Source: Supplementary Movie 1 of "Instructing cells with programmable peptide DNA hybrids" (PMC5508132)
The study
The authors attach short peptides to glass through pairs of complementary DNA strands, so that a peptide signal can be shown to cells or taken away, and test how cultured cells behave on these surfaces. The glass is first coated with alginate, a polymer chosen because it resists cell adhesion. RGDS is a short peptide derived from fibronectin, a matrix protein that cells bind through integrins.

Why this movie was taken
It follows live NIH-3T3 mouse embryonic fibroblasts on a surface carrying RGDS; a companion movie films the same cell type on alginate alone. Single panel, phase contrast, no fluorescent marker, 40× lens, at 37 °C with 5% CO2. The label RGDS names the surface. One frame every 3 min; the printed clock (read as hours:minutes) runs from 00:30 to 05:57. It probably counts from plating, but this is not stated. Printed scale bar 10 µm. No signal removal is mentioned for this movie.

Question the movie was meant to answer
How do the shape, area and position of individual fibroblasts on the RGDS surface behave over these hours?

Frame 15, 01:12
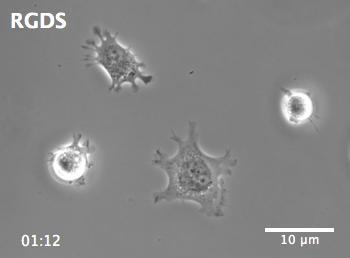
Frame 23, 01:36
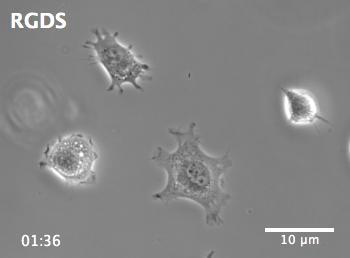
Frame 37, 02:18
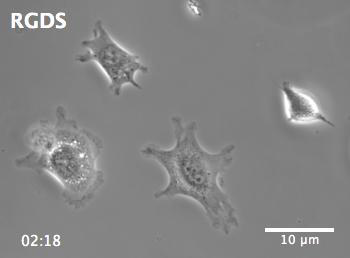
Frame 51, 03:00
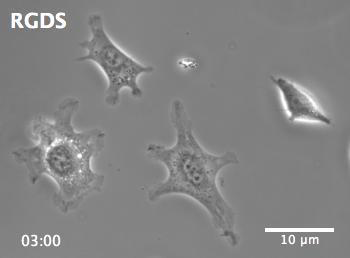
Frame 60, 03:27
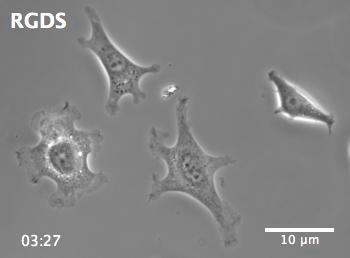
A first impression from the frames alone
Granule-rich cytoplasm lies on the future forward side before the nucleus begins to move. Seen: bright and dark granules are conspicuous at the lower end from about 00:57-01:36. From about 03:00 they form a distinct cluster between the nucleus and the lower arms. The nucleus creeps toward that side only from about 02:40, and the cluster stays ahead of it to the end. Known: many migrating fibroblasts place the centrosome and Golgi ahead of the nucleus. Inference: organelle asymmetry may have been set during spreading and may predict direction even though no single leading edge exists. The granules are unidentified.

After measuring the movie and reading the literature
Granules lie ahead before one fibroblast's nucleus moves
In one of three crawling fibroblasts that could be measured, a granule-rich end faces the way the nucleus later creeps more than an hour before it moves, but that is also where almost all the cell's cytoplasm lies, and granules do not reliably foretell movement in the other two.

First, what is missing. To say that granules predict direction one needs many cells, labelled organelles and a correction for cell shape. These movies give three measurable moving cells: one agrees, one is mixed and one disagrees. The predictive reading is therefore untested as a rule.

The agreeing cell is the upper-left fibroblast. It begins as a half-spread oval with its nucleus near the upper-left end. The nucleus stays nearly still until about 02:45-02:57, then creeps about 40 px down and right. A fixed speck moves at most 2 px over frames 44-110, so this is not drift. Granules lie at the lower-right end by 00:57-01:33, at 50-60 degrees from the nucleus against a later path at 49 degrees; before motion they swing to 72-82 degrees, still on the forward side.

In the early frames almost no cytoplasm lies behind the nucleus, and the centre of all cytoplasm is on the same side, 14-15 px away against 16-18 px for granules. The early alignment may be little more than an off-centre nucleus. At frames 38-42, still before motion, granules are about 1.5 times denser in front, and this survives changes of nuclear position and threshold. Some true asymmetry is therefore seen. From frame 74 it is no longer measurable, although a patch below the nucleus is visible.

In the alginate cell, granules point toward the next nuclear displacement in 4 of 8 usable intervals, weakly in 2 and not in 2; they beat all-cytoplasm direction in later intervals but not in the strongest early ones. In the centre cell the strongest granule sector is on the left shortly before the nucleus moves down. The other two cells have nearly still nuclei. Movies 3 and 5 do not resolve the structures.

The best reading is ordinary front-rear asymmetry: nucleus at one end, organelles at the other, and the nucleus following the body. Cause and granule identity are untested. I found nothing on this in the source text passages, Figs 1-3 or Supplementary Figs 4, 5 and 7. The nearest paper opened, PMC6373915, reports Golgi positioning before nuclear reorientation in mouse fibroblasts. What remains new is one unlabelled example during spreading.

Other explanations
1. Organelle position sets or predicts direction beyond cell shape: 8%. For: front enrichment before onset. Against: alginate cell, cosine of granule vector with the next nuclear displacement is 0.96, 0.45, 1.0, 1.0, -0.99, 0.12, -0.15, 0.88 in eight intervals, so 4 of 8 agree. All-cytoplasm direction gives 0.97, 0.10, 0.84, 0.98, -1.0, -1.0, -0.94, 0.47: granules do better in later intervals, which favours this rival, and equally in the strongest early ones. Cautions: the frame-25 and frame-33 spot masks include some halo, the frame-33 granule vector is only about 1 px, and some displacements are 5-7 px. Left out: frame 66 (0.99, overlaps another interval) and frame 73 (-0.4, halo). Centre cell: granules ring the nucleus; the strongest sector at frame 78 is the left (11.6 against 1.9-7.3), yet the nucleus then moves down from (185,174) to (182,191). Right cell: granules at lower right at frame 57, nucleus nearly still. Left cell: granule ring, nucleus nearly still.

2. Thickness or halo optics alone: 10%. For: early granules lie beside bright halo; enrichment vanishes as the cell flattens. Against: discrete dots persist inside the flat body away from halo.

3. Coincidence: 7%. With one cell, a match within 20 deg has about a 1 in 9 chance (arithmetic); not excluded.

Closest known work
Nearest: PMC6373915 (passages opened). Tracks nucleus and Golgi in live mouse fibroblasts; states that Golgi positioning precedes nuclear reorientation and that Golgi and MTOC face the leading edge with the nucleus rearward. Same: organelle axis set before a nuclear change. Differs: labelled Golgi, wrinkled substrate, orientation rather than translocation, angles treated as apolar. Left as new: only one unlabelled cell during spreading on RGDS-DNA.

PMC8534269 (passages opened): LC3 vesicles in front of the nucleus in migrating HEK-HT cells, isotropic in static ones, front peak stable over 120 min. Differs: line patterns, turning cells excluded, onset not resolved.

PMC7463699 (passages opened): Rat2 fibroblast mass distribution; describes the nucleus moving rearward in polarising cells, leaving MTOC and Golgi between nucleus and front. Differs: no granule prediction test.

PMC7593626 (not opened; abstract): Golgi and centrosome reorient toward the front in myoblasts.

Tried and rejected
Rolling template tracking of the nucleus: slid onto texture 8-10 px below the nucleus before frame 50; replaced by reading nucleoli. Threshold segmentation: lost the granular half in many frames; numbers not used. First polygons: rear values after frame 66 contaminated by halo; redrawn tighter, still no late asymmetry, and varied settings agree. The fixed-speck template from frame 60 jumped at frames 96-110; the frame-78 template held at correlation 0.90-0.93 there. Movies 3 and 5 viewed but not measured. Polygons and nuclear points come from one unblinded observer.

